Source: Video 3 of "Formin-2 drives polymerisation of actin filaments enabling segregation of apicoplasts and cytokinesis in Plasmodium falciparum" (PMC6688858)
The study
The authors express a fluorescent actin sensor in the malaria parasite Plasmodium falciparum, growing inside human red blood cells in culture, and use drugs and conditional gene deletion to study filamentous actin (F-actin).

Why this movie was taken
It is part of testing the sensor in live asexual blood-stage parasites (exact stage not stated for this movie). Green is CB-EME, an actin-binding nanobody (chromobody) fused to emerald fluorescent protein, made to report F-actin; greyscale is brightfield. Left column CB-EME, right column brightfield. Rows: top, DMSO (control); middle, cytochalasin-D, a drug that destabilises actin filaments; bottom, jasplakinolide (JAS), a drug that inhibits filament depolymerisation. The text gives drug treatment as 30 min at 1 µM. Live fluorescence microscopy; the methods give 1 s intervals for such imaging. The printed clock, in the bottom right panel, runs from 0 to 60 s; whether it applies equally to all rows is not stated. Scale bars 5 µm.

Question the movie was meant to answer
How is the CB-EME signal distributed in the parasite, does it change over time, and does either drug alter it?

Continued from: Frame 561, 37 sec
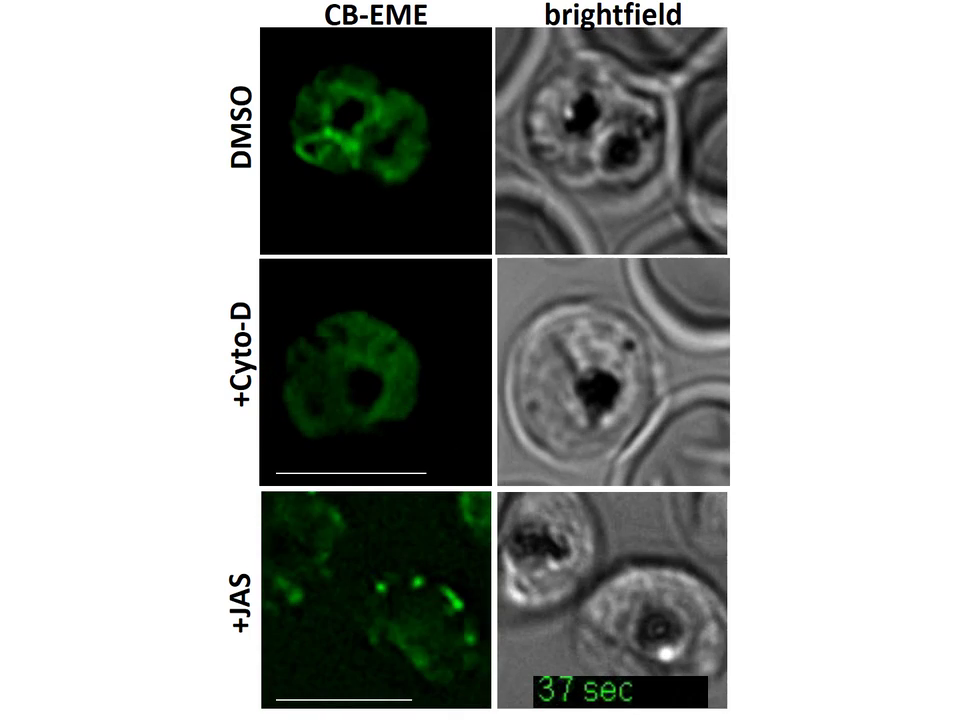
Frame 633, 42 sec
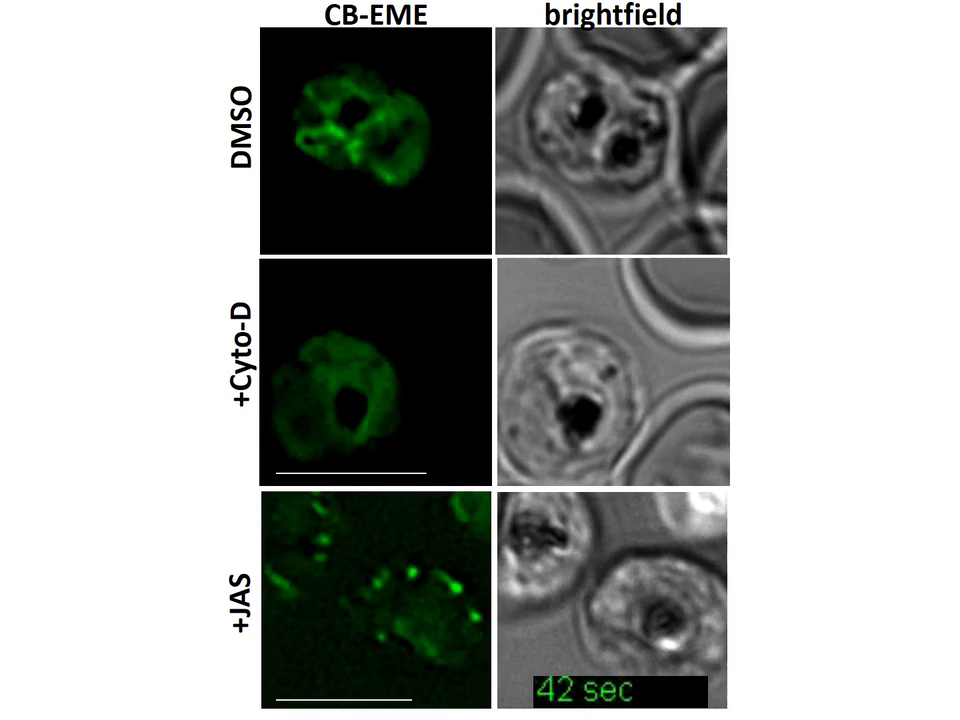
In the control, CB-EME-labelled F-actin tightens again around the edge compartment. The angular loop persists for several seconds, then becomes a shorter, thicker ring with a smaller sensor-free centre by 42 s. The connected strands break into patches, and the outline around the upper food vacuole softens. This second narrowing shows that the arrangement is reversible, through filament bundling and sliding or the compartment moving in depth. The slight shift of the upper pigment keeps tilt possible.

The cytochalasin-D host cell drifts, most abruptly in the last second, carrying parasite and pigment together. The slit sharpens, then weakens as the dim lobe separates further, consistent with tilting. The band beside the food vacuole brightens to about 1.4 times the cytosol at 40 and 42 s and moves with the vacuole, but no other strands come into view.

In jasplakinolide, the right-hand parasite's peripheral row keeps its order. The short bar becomes a compact spot again, supporting changed orientation or focus. The end focus shifts farther than the pigment, so rotation or deformation probably adds to carriage. In the left parasite, several foci now line the side facing its neighbour as its pigment changes shape, probably by turning into focus.

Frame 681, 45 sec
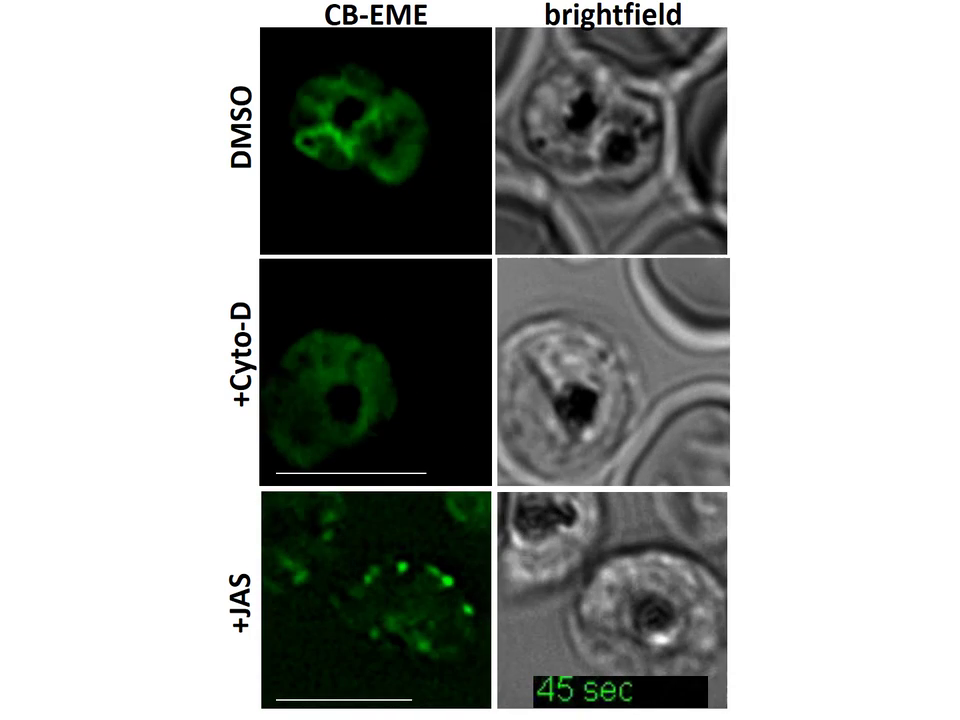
In the control, CB-EME-labelled F-actin reconnects the edge compartment with the upper parasite's interior. The patches seen at 42 s rejoin as a forked strand running from a compact loop into the central knots, and the rim around the upper food vacuole sharpens, while the far-edge patch of the second parasite softens. The dark brightfield body stays beside or within the loop through this interval and is clearest at 44–45 s, which strengthens the case for a real organelle at a lasting site. The pigment shifts little, so filaments may be bundling or sliding along the same route, though depth still contributes.

In cytochalasin-D, the slit beside the pigment sharpens abruptly in the last second as the dim lobe blends into the main body, probably another tilt. The band beside the food vacuole weakens at 43–44 s and brightens at 45 s together with the slit, so its visibility again follows the cell's orientation.

In jasplakinolide, the right-hand parasite's upper foci now shift by about the same distance as its pigment, favouring simple carriage. Its lower signal resolves into spots while the left cell's foci blur as its pigment moves, most likely changes in focus.

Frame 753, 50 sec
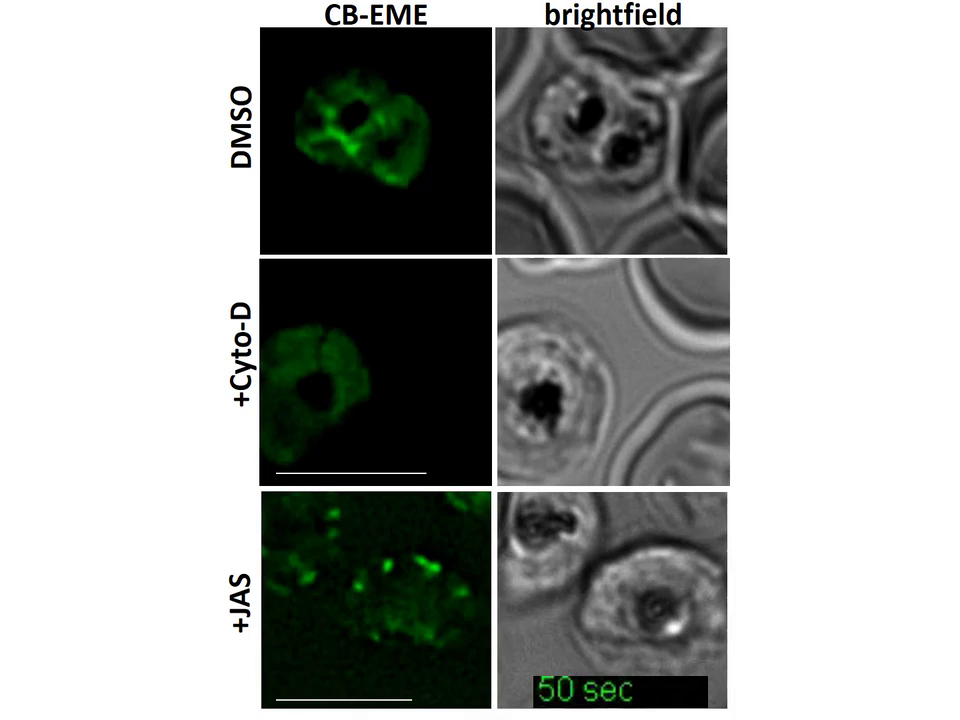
In jasplakinolide, the right-hand parasite turns with its stabilised actin foci held in place. The peripheral CB-EME foci sweep around the edge in one rotational sense while keeping their order. The pigment shifts little, but the refractile spot beside it swings about 25° in the same sense by 51 s, and a focus on the opposite flank follows. This is stronger evidence for rotation of the whole parasite than the foci alone gave, and argues against each focus travelling independently. The end focus dims by 50 s, probably by leaving focus.

In the control, the edge loop and its link to the central knots stay recognisable until about 49 s, then the loop loses its closed outline, leaving a branched strand near the food vacuole. F-actin may be unbundling or sliding there, but the upper pigment also becomes more compact, so tilt may contribute.

The cytochalasin-D host cell drifts quickly and its slit fades from 48 s and is gone by 50 s, consistent with turning. A narrow sensor-free cleft appears at 50 s. The band beside the food vacuole stays visible to 49 s and then dims, and no other strands appear.

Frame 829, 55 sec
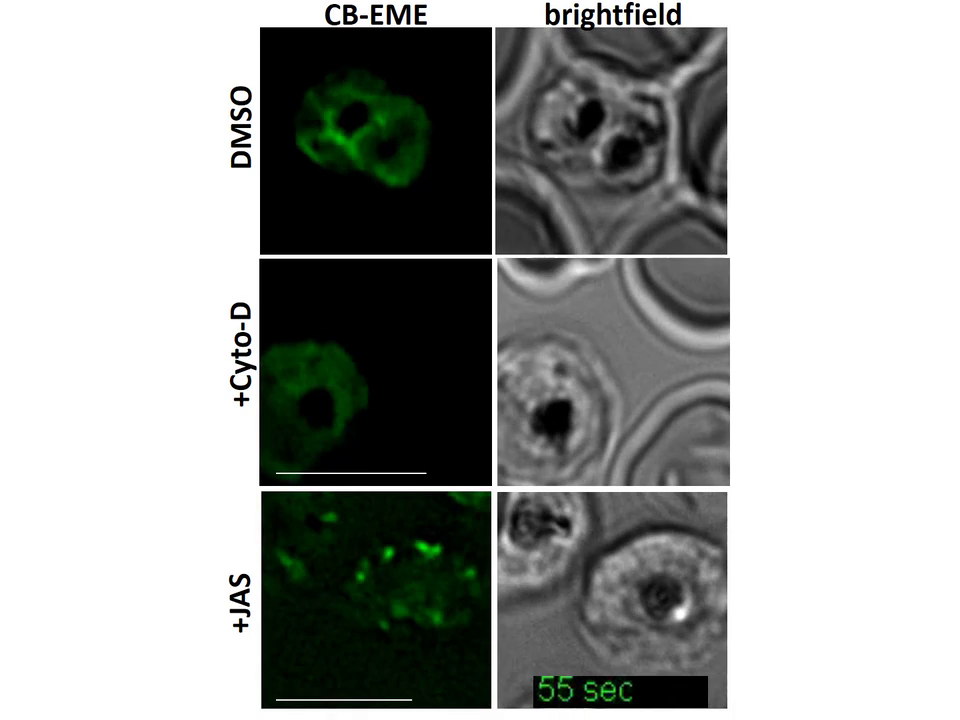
In the control, CB-EME-labelled F-actin re-encloses the edge compartment. The branched strand brightens around 52 s, then dims, while strands close around a small sensor-free space at the upper parasite's edge by about 53 s and still surround it at 55 s, with the dark brightfield body beside it. The far-edge patch in the second parasite meanwhile dims a little but stays about twice the local cytosol. Repeated return to the same site suggests that filaments reassemble or rebundle along a favoured route, although the compartment could also be moving back into focus.

In jasplakinolide, the right-hand parasite's peripheral foci move together after 52 s, keeping their order as pigment, refractile spot and host cell shift the same way. Carriage, with slight turning or deformation, explains this without filament turnover. The left parasite's foci thin out as its pigment changes shape, probably through refocusing.

The cytochalasin-D parasite loses its cleft within about a second, and a small dark body appears in brightfield, consistent with turning. The band beside its food vacuole is fainter than before but still traceable at 55 s, despite a further abrupt drift, and no new strands form.

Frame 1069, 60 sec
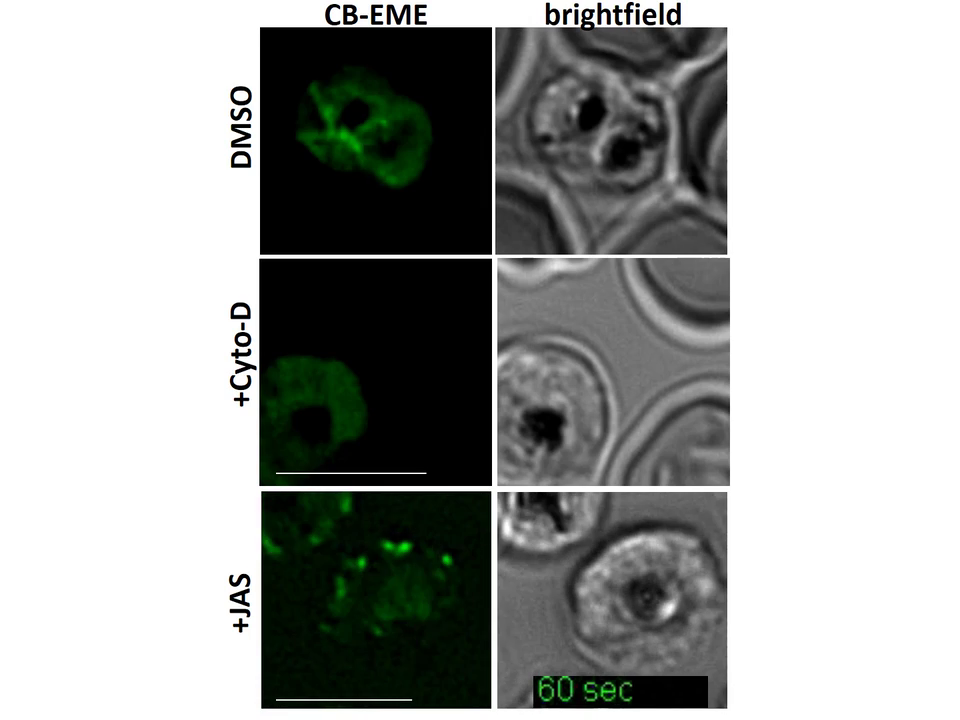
In the control, CB-EME-labelled F-actin opens the compartment's loop into a fan of strands. By 60 s, one straight strand extends along the upper food vacuole towards the rim, while others run from the parasite edge into the bright knot between the food vacuoles. Pigment moves little, so filament bundling, sliding or growth is likely, though tilt could help reveal the straight strand.

The cytochalasin-D host cell gains a crisp outline and loses its small dark body from view between 57 and 60 s, suggesting turning or refocusing. The band beside the food vacuole fades into the cytosol over the same seconds, as it did at 29 s, so this view probably misses it.

In jasplakinolide, motion continues after the clock stops, so its rates cannot be read from it. The right-hand parasite's peripheral foci keep their order as host cell and pigment shift together, while a lower focus fades, probably through turning. Its neighbour's foci brighten as that cell drifts out of view. Across the movie, control actin rearranges, cytochalasin-D leaves a mostly smooth cytosol with one lasting band beside the food vacuole, and jasplakinolide leaves persistent, mostly peripheral foci. This is consistent with CB-EME reporting F-actin, although the band means that loss under cytochalasin-D may be incomplete.

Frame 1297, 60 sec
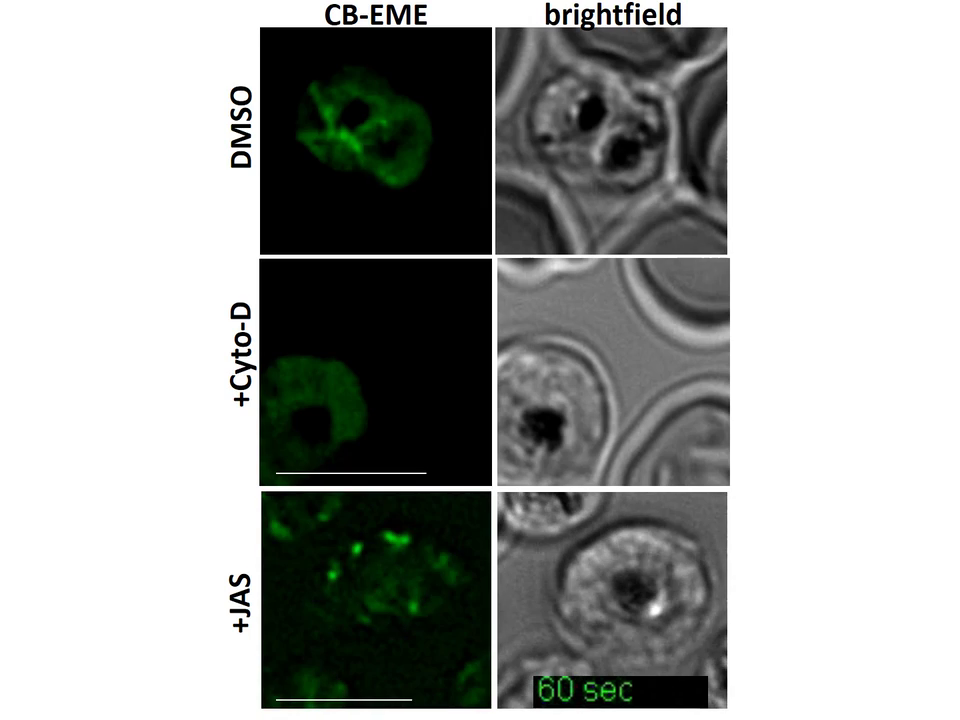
In jasplakinolide, the stabilised F-actin foci outlast a marked change in host-cell shape. The host cell folds inward along its lower flank, holds a kidney-like outline for a time, then rounds up, yet the parasite's upper CB-EME foci keep their order. The upper pair looks like a single focus during the deformation and shows two parts again once the cell rounds. This reversal favours turning or focus change over filament fusion and splitting. The far-flank focus stays compact until that rounding, then gives way to dim patches, probably by refocusing, though disassembly cannot be excluded. A focus near the refractile spot beside the pigment brightens midway and persists. It may lie at the food vacuole, or on the parasite surface above or below it, so not every focus is clearly peripheral.

The control and cytochalasin-D recordings have ended on their last images, so their stillness says nothing about actin stability.

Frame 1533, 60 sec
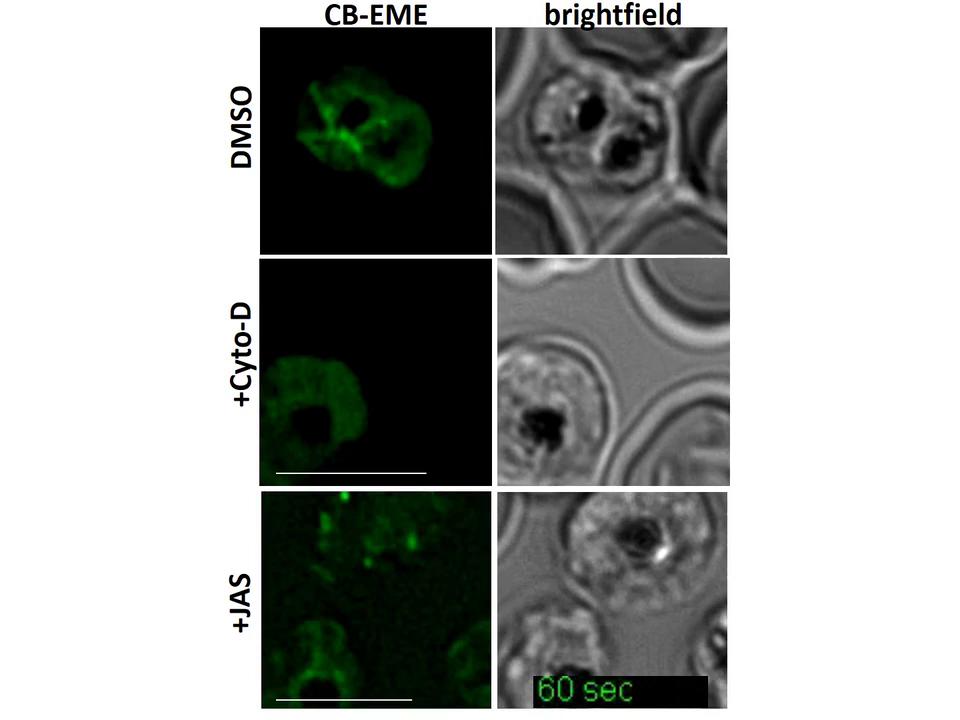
In jasplakinolide, the stabilised F-actin foci again travel with the parasite as its host cell drifts, most steadily from midway on. Pigment, refractile spot and foci shift the same way by similar distances until the upper pair leaves view, so its disappearance is not filament loss. The focus near the refractile spot stays close to it, suggesting attachment to or near the food vacuole, though a focus above or below it could be carried along too. Along one flank, a compact focus lengthens and a dim short strand appears, probably through turning or refocusing.

A second parasite moves into view with a different pattern: CB-EME forms broad, soft strands around a sensor-free space that overlies the pigment, presumably its food vacuole, with few compact foci. Compact peripheral foci are therefore not the only arrangement under jasplakinolide; parasite stage, drug response or focal depth could explain the difference.

The control and cytochalasin-D rows remain on their last images.

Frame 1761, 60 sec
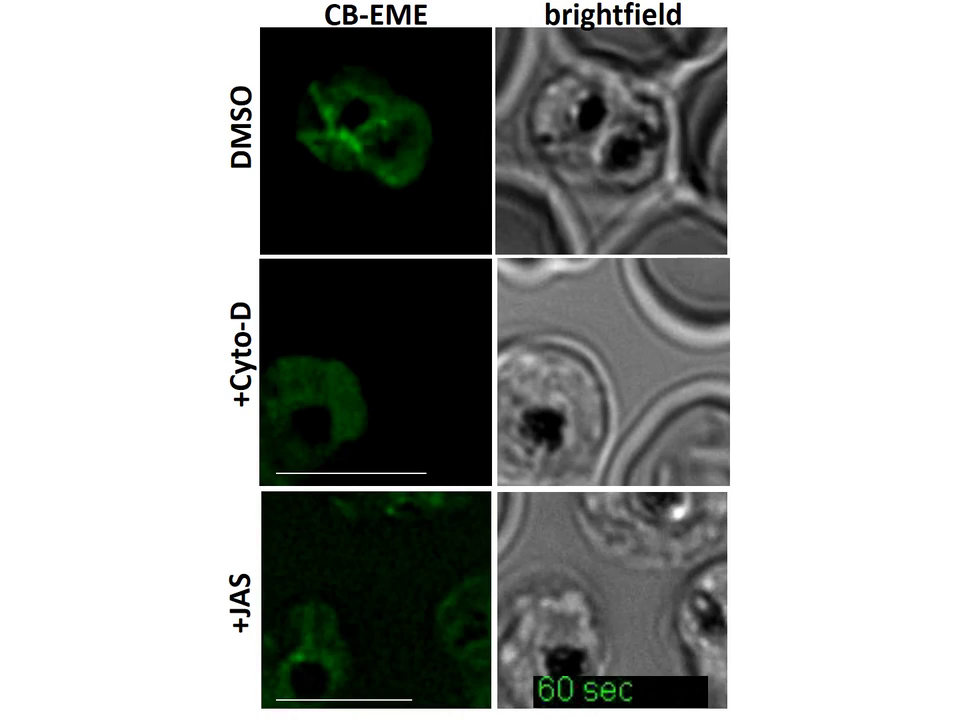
In jasplakinolide, the upper parasite loses its compact CB-EME foci from focus as its host cell drifts out of view. Most of them, including the one beside the refractile spot, dim together early on, just as the host cell's outline softens; a small focus sharpens again near the end. Joint dimming and partial return favour a depth change or turning over filament disassembly. Because the refractile spot stayed visible while its neighbouring focus faded, the two may lie at different depths, which weakens the earlier suggestion that the focus is attached to the food vacuole.

The lower parasite keeps a sensor-rich rim around its food vacuole, with soft strands running away from it, as its pigment moves into view. Stabilised F-actin probably surrounds this organelle. A third parasite, only partly in view, shows a dim edge and soft strands around sensor-free spaces, so the diffuse pattern is not unique to one cell.

The control and cytochalasin-D rows remain on their last images.

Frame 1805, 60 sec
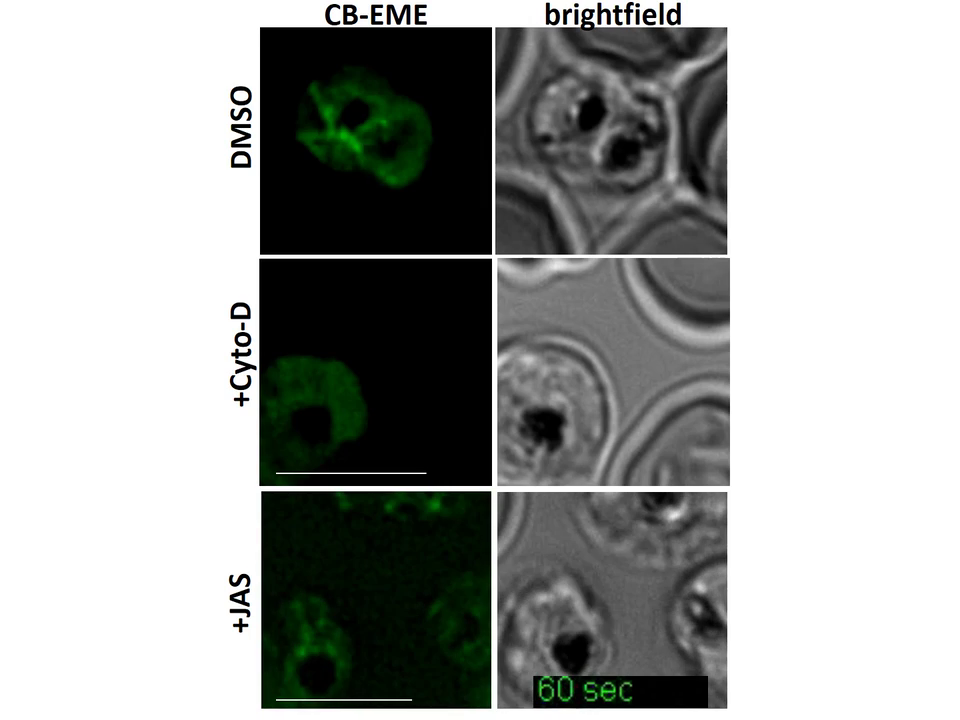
In jasplakinolide, the upper parasite's stabilised F-actin foci return to view, which supports the earlier reading that their joint dimming was a change of depth or turning rather than disassembly. The CB-EME signal, soft at first, sharpens into several compact spots while the refractile spot beside the pigment loses brightness, as expected if the parasite shifts through focus.

The lower parasite keeps its sensor-rich rim as the food vacuole and pigment shift together, so the F-actin probably surrounding this organelle travels with it. The soft strand leading away from the vacuole gives way to a patchier, branched mesh. The host cell's far end changes from a blunt, uneven outline to a narrower peak over the same period, so deformation or tilt could explain the new pattern without filament turnover. The third parasite moves further into view and remains dim and diffuse, with sensor-free spaces.

The control and cytochalasin-D rows remain on their last images.

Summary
Inside its host red cell, *P. falciparum* digests haemoglobin in a food vacuole, marked by dark haemozoin. Apicomplexan actin is known from other work to form short filaments that fall apart readily (PMC3188518); CB-EME concentrates on filaments above a diffuse cytosolic signal. In control parasites, CB-EME formed patches and strands at the edge and around the food vacuoles (0 s). These rearranged within seconds: an edge bar shrank and returned (8–22 s), strands enclosed a small edge compartment (from about 21 s), the loop narrowed and reopened (34–37 s), came undone at 50 s, closed again by 53 s and fanned out by 60 s, while the pigment barely moved. Cytochalasin-D parasites kept a mostly smooth cytosolic signal that spared the food vacuole, but one straight band, about 1.6 µm long, lay beside the vacuole for most of the minute and turned with the cell (14–17 s). Jasplakinolide parasites kept compact, mostly peripheral foci, which largely travelled or turned with the cell, and one had a strand along its food vacuole (3–20 s). In that row, filming continued after the clock stopped at 60 s, and other parasites came into view with softer strands and a rim around the food vacuole. Filaments probably assemble, bundle or slide in untreated cells, but single-plane imaging cannot separate these from tilt.

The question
The movie answers this partly. Distribution is clear: in controls, CB-EME lies in patches, strands and food-vacuole rims over a cytosolic background (0 s). It changes over seconds (compare 0, 22, 37 and 60 s), although focus contributes; the diffuse control signal also falls steadily by about half, probably from bleaching. Both drug rows differ from control. Cytochalasin-D leaves a smoother signal, with a band only about 1.4 times the cytosol at its clearest (1, 12, 21 and 42 s), whereas the brightest control structures exceed twice the cytosol. Jasplakinolide shows persistent compact foci at 0–60 s. This supports CB-EME reporting F-actin. However, the band leaves open whether cytochalasin-D removed all filaments; in another movie of the study, an actin-deleted parasite is smoother still. There is one field per condition, no before-and-after view of the same cell, unmatched stages and no quantification by the authors in the movie. The softer pattern in later jasplakinolide parasites also shows variability, so drug effects on turnover are not measured.

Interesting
First, control F-actin repeatedly enclosed one compartment at the parasite edge (about 21–49 s and 52–56 s), where a dark body was visible in most seconds, including before the loop closed. Actin-I is reported to take part in haemoglobin uptake and vesicle traffic (PMC10439200), so it may help move haemoglobin-containing vesicles here. Confidence is moderate that a real body lies there and low for an actin function, because the loop may change by moving through focus. Fast volumetric imaging with membrane and haemoglobin-uptake markers, with and without cytochalasin-D or actin deletion, would test this.

Second, sensor-rich structures border the food vacuole in all three rows: rims and strands in controls, a strand and later a rim in jasplakinolide, and the straight band in cytochalasin-D. F-actin could support or position the organelle, but the band could equally be cytosol squeezed beside it. Confidence is moderate for the enrichment and low for the function. A food-vacuole membrane marker, free emerald as a control for cytosol crowding, higher cytochalasin-D doses and vacuole tracking after actin deletion would help.

Third, jasplakinolide foci kept their order as the right-hand parasite turned (45–51 s), the refractile spot beside its pigment swinging about 25° the same way. This suggests attachment near its surface. Confidence is moderate for shared movement and low for anchorage, since slow diffusion could look similar. Three-dimensional tracking with a parasite-membrane marker, and photobleaching of single foci, would distinguish anchorage, carriage and turnover.

